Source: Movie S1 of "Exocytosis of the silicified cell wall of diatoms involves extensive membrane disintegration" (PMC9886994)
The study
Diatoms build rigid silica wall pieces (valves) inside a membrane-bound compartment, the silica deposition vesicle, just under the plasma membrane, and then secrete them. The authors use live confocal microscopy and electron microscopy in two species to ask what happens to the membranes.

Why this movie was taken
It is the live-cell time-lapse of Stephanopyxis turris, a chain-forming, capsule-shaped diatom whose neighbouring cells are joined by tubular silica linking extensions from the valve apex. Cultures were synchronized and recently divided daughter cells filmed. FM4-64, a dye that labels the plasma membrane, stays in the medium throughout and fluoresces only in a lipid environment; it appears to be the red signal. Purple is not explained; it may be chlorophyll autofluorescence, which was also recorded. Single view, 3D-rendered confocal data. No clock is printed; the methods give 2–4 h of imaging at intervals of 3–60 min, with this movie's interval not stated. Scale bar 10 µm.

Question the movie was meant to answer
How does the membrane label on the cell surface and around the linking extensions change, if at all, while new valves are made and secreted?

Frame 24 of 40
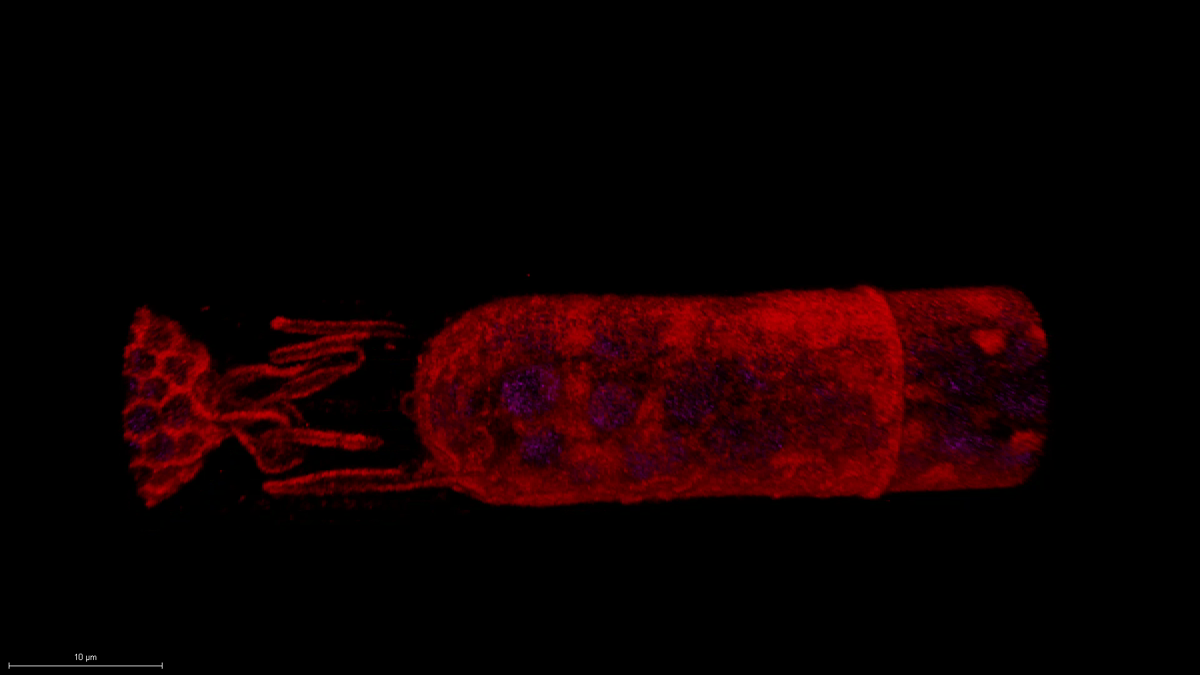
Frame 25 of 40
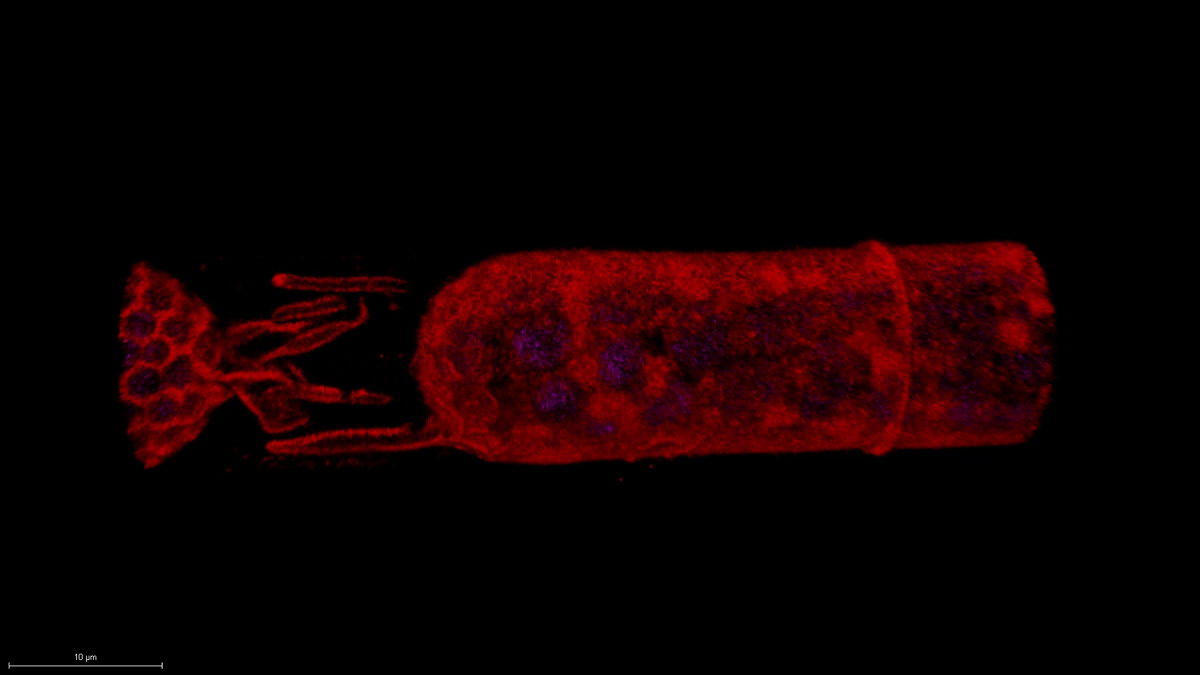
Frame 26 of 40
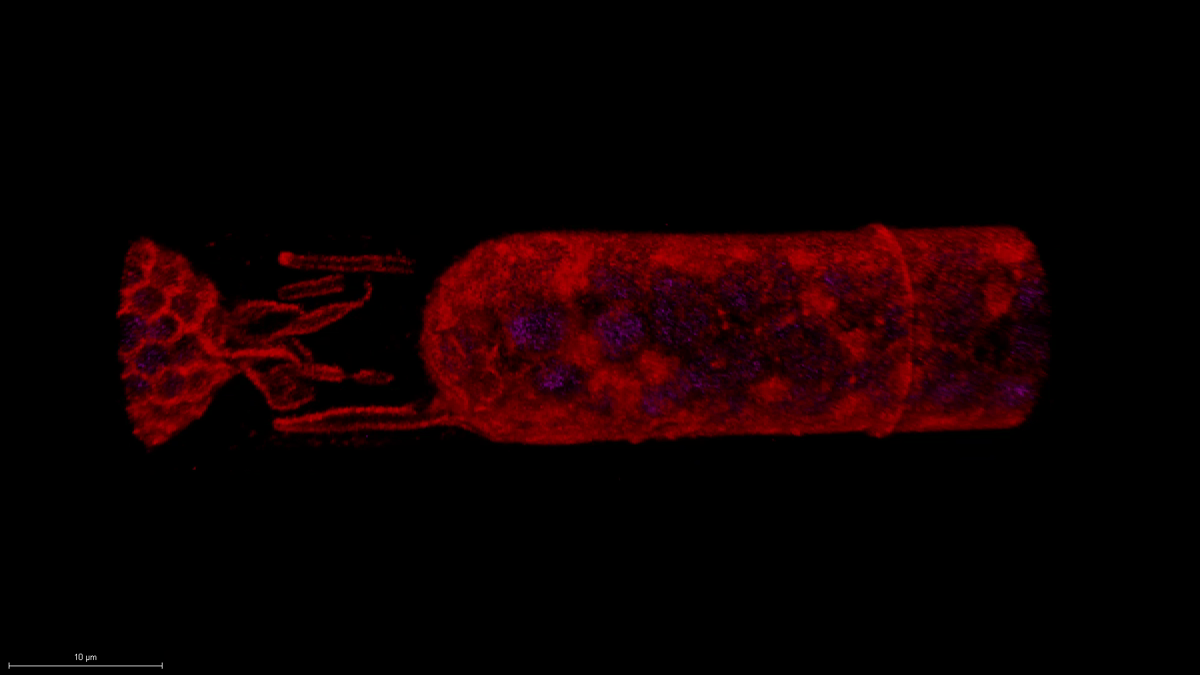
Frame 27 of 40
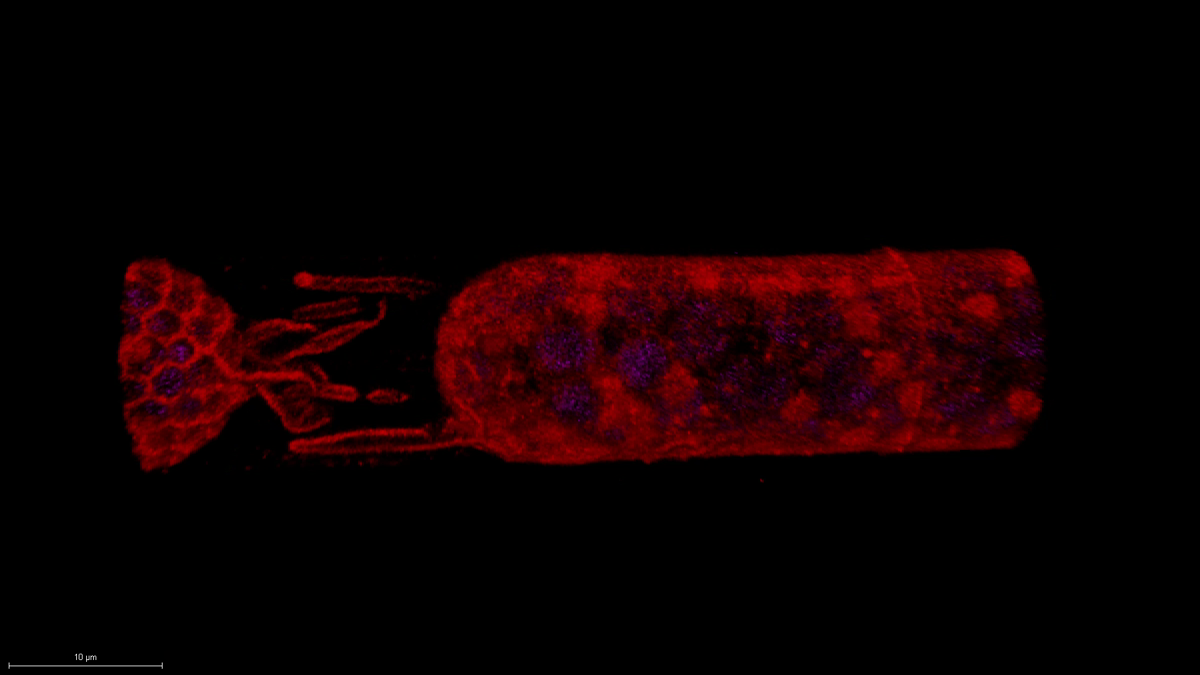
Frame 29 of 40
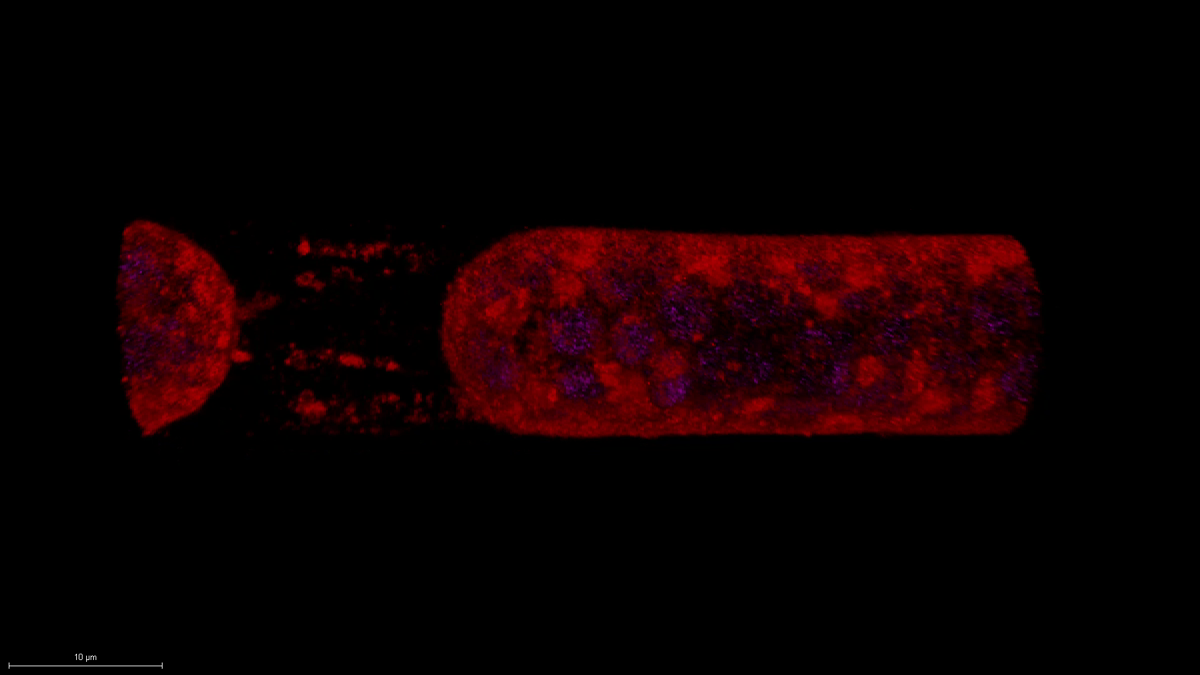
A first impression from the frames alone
Several membrane losses in both sisters fall within one interval. Seen: between frames 27 and 28 the right-hand sleeves change from mostly continuous lines to beads, the last attached extension loses its continuous line, the ring largely disappears, and the sister's honeycomb goes. The right-hand sleeves had survived about four frames until then. Inference: the coincidence may be chance. Other possibilities are a factor released by the sister into the shared girdle space (lipase, protease, ionic or pH change), mechanical coupling through interdigitated extensions, or light or mechanical disturbance of fragile membranes. The ring and the sleeves failing together also suggests one connected residual membrane sheet losing its last anchor.

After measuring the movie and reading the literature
Shed membranes of sister diatoms collapse nearly together
In one filmed pair of daughter diatoms, the leading cell's cast-off membranes broke into beads in the same six-minute step in which its sister's own membrane came loose from its new wall, but a second pair in the paper's supplement shows that the sister's step alone does not trigger the collapse.

When these diatoms finish a new valve they cast off the outer membranes that covered it. Here the right-hand daughter let go between frames 22 and 23 and its sister five intervals later. Did the sister's step also destroy what the first cell had left behind? The decisive test, many pairs with both sisters scored, cannot be run on one movie, and the one informative supplementary pair speaks against a trigger.

The timing is real in this one pair. At 27-28 the sister's honeycomb contrast fell from 0.26 to 0.17, like the leader's own earlier loss (0.30 to 0.17). In the same interval 5 of 5 traced leader pieces became uneven or beaded, one only weakly. The last attached sleeve had shown no decline, then its mean fell from 138 to 74. No saturation, brightness jump or unusual shift accompanies this. Two parts need correcting. The marginal ring had been fading since frame 24 and was not lost abruptly. And the sister's sleeves are not all part of it: 3 of 4 traced stay gap-free at frame 28 and go only at 29.

In Fig. S6A the sister lets go one interval after the leader, yet membranes stay around the extensions at least 36 min more. The sister's exocytosis is therefore not sufficient. A single sheet losing its anchor fails because 4 of 5 leader pieces were already detached. A shock to the whole field fits poorly with the surviving sister sleeves, though cumulative light damage has no unlit control.

I favour ordinary progressive disintegration with a chance overlap, about 57%. Evidence against it: sleeve life is not constant (24-36 min for the leader, at most 12 for the follower, 36-60 for remnants in S6A), and 0 of 6 other pairs in Fig. S5 have a sister lag as long as this one, so I cannot say how likely such overlap is. A change in the shared, girdle-enclosed space could end all remnants together: 9 of 9 traced sleeves fail within two intervals. I give that 22-24%. No chemistry was measured.

The paper (PMC9886994) reports the disintegration and shows its stages, but in what I read does not compare the sisters. Fig. 3 and Fig. S4, also opened, carry no sister timing. Its Fig. 2b panel marked 156 min matches movie frame 28, apparently one interval early against Fig. 2b' (inference). PMC5525289 shows near-synchronous sibling exocytosis in another diatom, not shed-membrane loss. What remains new is a timing relation in one pair.

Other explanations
1. A change in the girdle-enclosed space (enzyme, ions, opening) ends remnants of both cells, not tied to sister uncoupling: about 24%. For: 4 detached pieces and 1 attached sleeve break together, and all 9 traced sleeves fail within two intervals; in S6A the remnants between the cells go within one 12-min sampling gap. Against: 3 of 4 sister sleeves in the same space stay gap-free one interval longer; S6A cannot assign remnants to each sister; no chemistry.

2. A factor released at the sister's exocytosis acts within 6 min: about 6%. For: 1 of 1 timing here. Against: S6A, remnants outlast the sister's step by at least 36 min (0 of 1).

3. One connected residual sheet losing its last anchor: about 3%. For: ring and attached sleeve end near-together. Against: 4 of 5 right-hand pieces were already separated from the cell, and the ring faded gradually.

4. Mechanical or light disturbance: about 8%. For: the leader's visible apex moved about 8 px (0.5 um) back at 27-28; cumulative light damage has no unlit control. Against: larger image shifts earlier did nothing, and 3 of 4 interdigitated sister sleeves survived.

5. Display or focus artefact: about 2%; neighbouring sleeves stay sharp at frame 28.

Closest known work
Nearest: PMC9886994 (source, opened): same process and probably the same cells; distal membranes detach and disintegrate extracellularly; sister lags visible in S5 and S6; it suggests that girdle bands form a quasi-enclosed compartment. Left as new: only the timing relation between the two sisters in this pair, whose cause is untested.

PMC5525289 (opened by keyword passages): T. pseudonana Sin1-GFP, sibling valve exocytosis within about 10 min. Same: near-synchronous siblings. Differs: follows an SDV protein into the plasma membrane, not shed membrane.

PMC11892497 (opened by keyword): S. turris silica patterning; no exocytosis passage returned.

PMC8324917, PMC11385223, PMC5647440: search abstracts only, not opened.

Kuhn and Brownlee 2005 (Coscinodiscus; cited by the source and a reviewer): membrane remnants on the exocytosed valve; not available, not read.

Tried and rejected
Chance estimate of 1 in 5 to 1 in 9: withdrawn, no measured distribution supports it. A straight-line ring detector locked onto other features after frame 26; replaced by a curved fit. Box coverage was insensitive; replaced by axis traces, hand-placed with a 10-13 px search, so neighbours may leak in. The left apex readout hit its window limit; discarded. The valve outline height falls at 23-24, not 27-28, so it gives no support. Literature searches for sister-linked shed-membrane loss in diatoms found nothing beyond the source.

